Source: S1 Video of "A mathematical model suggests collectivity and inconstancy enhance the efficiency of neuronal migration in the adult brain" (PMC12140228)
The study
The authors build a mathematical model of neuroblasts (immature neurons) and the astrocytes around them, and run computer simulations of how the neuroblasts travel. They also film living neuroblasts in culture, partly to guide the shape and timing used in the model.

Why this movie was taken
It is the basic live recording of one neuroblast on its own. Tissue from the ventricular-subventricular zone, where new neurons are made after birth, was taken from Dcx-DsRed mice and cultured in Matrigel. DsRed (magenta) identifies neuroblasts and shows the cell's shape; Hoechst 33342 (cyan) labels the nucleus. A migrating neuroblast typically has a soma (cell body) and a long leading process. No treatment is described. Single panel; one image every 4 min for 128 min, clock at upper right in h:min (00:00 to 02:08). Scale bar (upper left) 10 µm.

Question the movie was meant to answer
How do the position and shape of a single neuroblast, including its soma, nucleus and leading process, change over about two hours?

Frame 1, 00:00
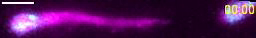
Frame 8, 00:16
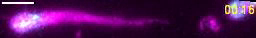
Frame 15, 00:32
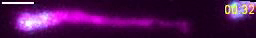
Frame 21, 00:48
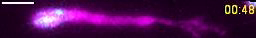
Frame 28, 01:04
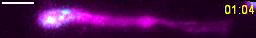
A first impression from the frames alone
The varicosity forms at the old end of the thick process, a boundary fixed from the start. Frames: the thick DsRed-filled shaft already ends near this place at 00:08 and again at 00:24-00:40, after a brief withdrawal just behind it at 00:16. From 00:48 a rounded varicosity occupies nearly the same site. It stays within about 1-2 µm until 02:08, while the soma advances more than 10 µm and the tip grows far beyond it. The notes treat the varicosity as new at 00:48, but its position seems to be inherited from where the early process had ended. Inference: a former growth cone or stall point may mature into a fixed node (adhesion, microtubule ends or an actin barrier) that divides the process into a wide proximal part and a thin exploratory part. A matrix pore holding the shaft is an alternative.

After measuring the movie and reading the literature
A swelling forms near where the process narrowed
In the one young neuron filmed, a lasting swelling built up near the place where the thick part of its leading process already narrowed at the start, and it stayed there while the cell body moved about 13 µm closer; why it forms there is untested.

The tests that would settle this claim cannot be run here. There are no fixed beads, no markers of adhesion or cytoskeleton, and only one live cell. What follows is about that one cell, and its cause is untested.

A migrating neuroblast extends a leading process and then moves its cell body forward. Here a rounded swelling appears partway along the process. The first reader proposed that its place was set by where the thick part of the process already ended.

The late part is firm. From 00:48 to 02:08 the swelling is at the site in 21 of 21 images. Its place varies by 0.47 µm in the image but by 2.50 µm relative to the nucleus front, which approaches at 5.6 µm/h. Over the whole movie the soma rear moves 13.4 µm and the tip at least 18 µm.

The early part is weaker. The local edge lies within 2 µm of the later place in 11 of 12 images and within 1 µm in 8. A clear peak is at the site in 8 of 12 and on the shaft behind it in none. However, the edge was sought near the late site. A free search picks the site in only 4 of 12 early images and the tip in the other 8. The edge also withdraws about 2.4 µm at 00:16, and the tip already lay about 4 µm ahead at 00:00. A narrowing near the later site is supported; a permanent boundary or a former tip is not.

Compression blocks lie near the edge, and subtracting image jitter did not reduce scatter. The published Fig 1a, which shows the thick end near one place in 6 of 6 rows, makes an artefact unlikely.

The likeliest account is ordinary: a settled shaft stays still while the soma travels along it and cytoplasm collects behind a narrowing. The swelling becomes steady just after the fastest soma advance, but peaks at the site came earlier, so this is not the whole cause. A gel pore would look the same, and a point nearer the soma also barely moves.

The source pictures this in Fig 1a but marks only soma and tip. The nearest paper, PMC3062553, describes transient swellings next to the soma of SVZ neurons in a Matrigel gel. This one lies about 27 to 20 µm ahead of the nucleus front and lasts at least 80 min; cortical interneuron swellings average 13.1 µm and 11.3 min. What is left as new is one example of a distant, long-lived swelling near an earlier narrowing.

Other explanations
1. Matrix pore or local gel narrowing (about 20%). For: sharp fixed neck, distal process bends beyond it. Against: nothing direct; gel not visible. Not excluded.

2. Ordinary pre-nuclear dilation/swelling (about 15%). For: same class of structure; soma advances towards it. Against: distal edge about 27 to 20 µm ahead of nucleus front and at least 80 min long, against 13.1 µm and 11.3 min in control cortical interneurons. Different cell type and front measure, so weak evidence. Its position is image-fixed rather than nucleus-fixed, but an ordinary swelling may also stay put while the nucleus comes to it.

3. Trapped organelles or cargo, or a stalling/differentiating cell (about 7%). For: persistence; soma mostly 1-5 µm/h after 01:24. Against: no marker.

4. Compression or display artefact (about 3%). For: near a block boundary; jitter test inconclusive. Against: obvious bulge of several px in 21/21 late images, early withdrawals, same place in Fig 1a.

Stage drift that cancels real motion cannot be excluded.

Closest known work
Nearest: PMC3062553 (opened). Same: postnatal SVZ neurons in a Matrigel-based gel form a swelling in the leading process before the soma advances; tip, wrist, distal process and dilation are named. Differs: transient and next to the soma; passages read do not relate its place to an earlier narrowing.

PMC7642122 (opened): swelling distance 13.1 µm, duration 11.3 min in cortical interneurons. Nearer and briefer.
PMC5532600 (opened): review; swelling lies farther from the soma in inhibitory neurons. Same kind.
PMC7490296 (opened): review; growth-cone traction and process tension. General mechanism, no fixed node in passages read.
PMC10924819 (opened): V-SVZ neuron growth cones; soma moves toward a swelling after growth-cone extension. Related; position inheritance not stated in passages read.

Left as new: in one cell, a long-lived, distant swelling near an earlier narrowing. Searches cover open titles and abstracts only.

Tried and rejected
Free-range edge search: 4/12 early images pick the site, 8/12 the tip; the claim of a fixed boundary from the start was narrowed. Jitter subtraction: did not reduce scatter, so the earlier argument from shared jitter against codec locking is withdrawn as decisive. Half-height edge: 147-157 px except a failure at 00:24 (130 px). Sudden new object at 00:48: rejected, peaks of prominence at least 0.2 at the site in 8/12 earlier images. Former process tip as the site: rejected at 00:00, tip about 4 µm ahead; an older tip before filming is untestable. Absolute DsRed as volume: not used.

